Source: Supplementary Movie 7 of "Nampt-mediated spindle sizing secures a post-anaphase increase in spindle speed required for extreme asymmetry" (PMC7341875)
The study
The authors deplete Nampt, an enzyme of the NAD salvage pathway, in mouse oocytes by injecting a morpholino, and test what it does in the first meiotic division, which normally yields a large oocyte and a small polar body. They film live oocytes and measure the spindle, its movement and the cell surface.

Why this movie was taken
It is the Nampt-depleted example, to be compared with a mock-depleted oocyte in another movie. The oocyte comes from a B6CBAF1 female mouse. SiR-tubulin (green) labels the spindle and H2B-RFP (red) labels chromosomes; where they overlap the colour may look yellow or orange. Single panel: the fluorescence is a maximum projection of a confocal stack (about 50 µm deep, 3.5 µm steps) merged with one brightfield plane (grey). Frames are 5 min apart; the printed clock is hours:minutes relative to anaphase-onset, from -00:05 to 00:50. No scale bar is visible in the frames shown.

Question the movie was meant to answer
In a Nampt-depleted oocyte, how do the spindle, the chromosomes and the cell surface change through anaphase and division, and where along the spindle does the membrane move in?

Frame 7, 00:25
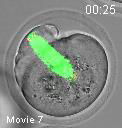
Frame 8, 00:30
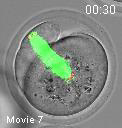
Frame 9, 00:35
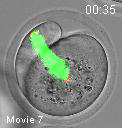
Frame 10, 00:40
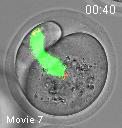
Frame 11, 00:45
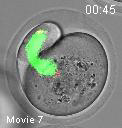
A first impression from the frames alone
The furrow–spindle contact shifts from about one-third to about the midpoint or just past it. Seen: the membrane first meets the array about a third of the way from its outer pole (00:25–00:35), but by 00:45–00:50 it contacts the bend at or just past mid-length, while the inner end draws back toward the furrow. Inference: either the spindle is pulled through the still-open neck into the lobe, or the furrow tip slides along the bundle until it reaches the midzone, or microtubules are lost from the inner half. The cut site would then be corrected late rather than fixed by the first ingression. Projection of a tilted spindle over one brightfield plane could exaggerate the shift.

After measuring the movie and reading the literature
Off-centre furrow ends near the spindle's middle
In one Nampt-depleted mouse egg the inward-cutting membrane first touches the division spindle about a third of the way along but 20 to 25 minutes later meets it near its middle; a second depleted egg did not do this after contact, and how it happens is untested.

The limits come first. The shift after contact is seen in 1 of 2 Nampt-depleted oocytes, and the tests that would decide its cause, a mark on the microtubules and a 3D membrane view, cannot be run on this file.

An egg normally cuts off a tiny polar body by pushing half its spindle out and closing the membrane around the spindle's middle. After Nampt depletion the paper reports one-sided furrows, usually nearer the leading pole, and uses this oocyte as its example.

Here the contact does not stay off-centre. Along the traced spindle it lies at 0.34-0.38 from the outer pole at 00:25-00:35, 0.46 at 00:40 and about 0.50 at 00:45-00:50. Straight distances from furrow tip to the two chromosome clusters agree, 0.34 to 0.50, a change of 0.15 +/- 0.06. Tilt of a straight spindle cannot create the early value; the late value, on a bent spindle, is less secure. 'Past the midpoint' is within error.

What moves? Relative to the 00:25 spindle axis, the furrow tip moves across (19 px) and hardly along (-2 +/- 3), while the inner chromosomes move 17 px along it toward the outer pole. But the outer chromosomes also move 7 px inward along it, so the spindle folds around the furrow rather than simply travelling out. The traced inner arm loses 11-13 px, the outer gains 7-10 and the total falls about 6%. The straight outer distance, however, changes only within error. Drawing of the inner half to and past the neck is my preferred reading; loss of inner microtubules remains possible.

The second depleted oocyte speaks against a general rule: contact at about 0.50, then 0.53-0.61, with its inner side shortening. In both controls the neck also goes from about a third to a half (0.30 and 0.36 at first). That fits the known migration that brings the midzone to the protrusion base, so the endpoint is not special to Nampt loss. Worm oocytes also close midway with a ring that began beyond the spindle, and second-division mouse eggs go from one-sided to two-sided furrows.

Fig. 5g pictures the late stage, with an opposite furrow arrow at 00:50; Fig. 5d gives one position per oocyte, with no time point that I could find. Figs 1, 3, 4 and 7 do not follow furrow position. What remains is modest: in one depleted oocyte, off-centre contact did not mean an off-centre late furrow. Whether the final cut is there, whether others do this, and whether anything actively corrects it are untested.

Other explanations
1. Loss of inner-half microtubules (about 15% as main cause). For: inner arm shortens in the main movie, the straight-distance outer arm is flat within error, and in Movie 5 the total falls mainly on the inner side. Against: traced total falls only about 6% while the traced outer arm grows. Not excluded.
2. Furrow slides inward along the bundle (about 10%). Tip movement along the original axis is -1.8 +/- 2.9 px; summed along the local, turning axis it is +1.9 to +2.4 px by three definitions, small beside 12-14 px for the inner chromosomes. Local slip on the bent bundle is not excluded.
3. Tilt or parallax (about 15%). A straight rod keeps its ratios in projection, so spindle tilt cannot create the early 0.34-0.38; a furrow at another height could. In the late bent frames the arms may tilt differently and distort 0.50. Not testable without the stack.
4. Hand placement (about 5%): tip placement was not blind; the shift is 2.7 SD of the assumed jitter.

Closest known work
Nearest: PMC6168559 (opened), same laboratory, normal mouse meiosis I: spindle migrates after anaphase onset and acute furrowing occurs only when the midzone arrives at the protrusion base. Same: midzone meets the cleavage neck through spindle movement; this covers the two control movies. Differs: Nampt intact, and the midzone arrives before acute furrowing rather than after an off-centre furrow has touched the spindle.
PMC7571700 (opened), C. elegans: ring starts beyond the outer pole, passes one chromosome set and constricts midway; pulling versus ingression unresolved. Different animal and geometry.
PMC3179692 (opened), mouse meiosis II: unilateral furrow, spindle rotation, then bilateral furrows at the midzone. No fraction measured.
PMC10569601, PMC5177604, PMC3256179: seen in search listings only, not opened.
Left as new: one depleted oocyte in which an off-centre contact becomes near-central after it is made.

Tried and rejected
Finding a midzone mark in the saturated green channel (not usable). First-pass H2B clustering failed in several frames; replaced by windowed centroids. Automatic furrow tracing was inexact. My first reading, that the spindle simply moves outward through the neck, was dropped because both chromosome sets converge along the original axis. No micrometre calibration attempted.

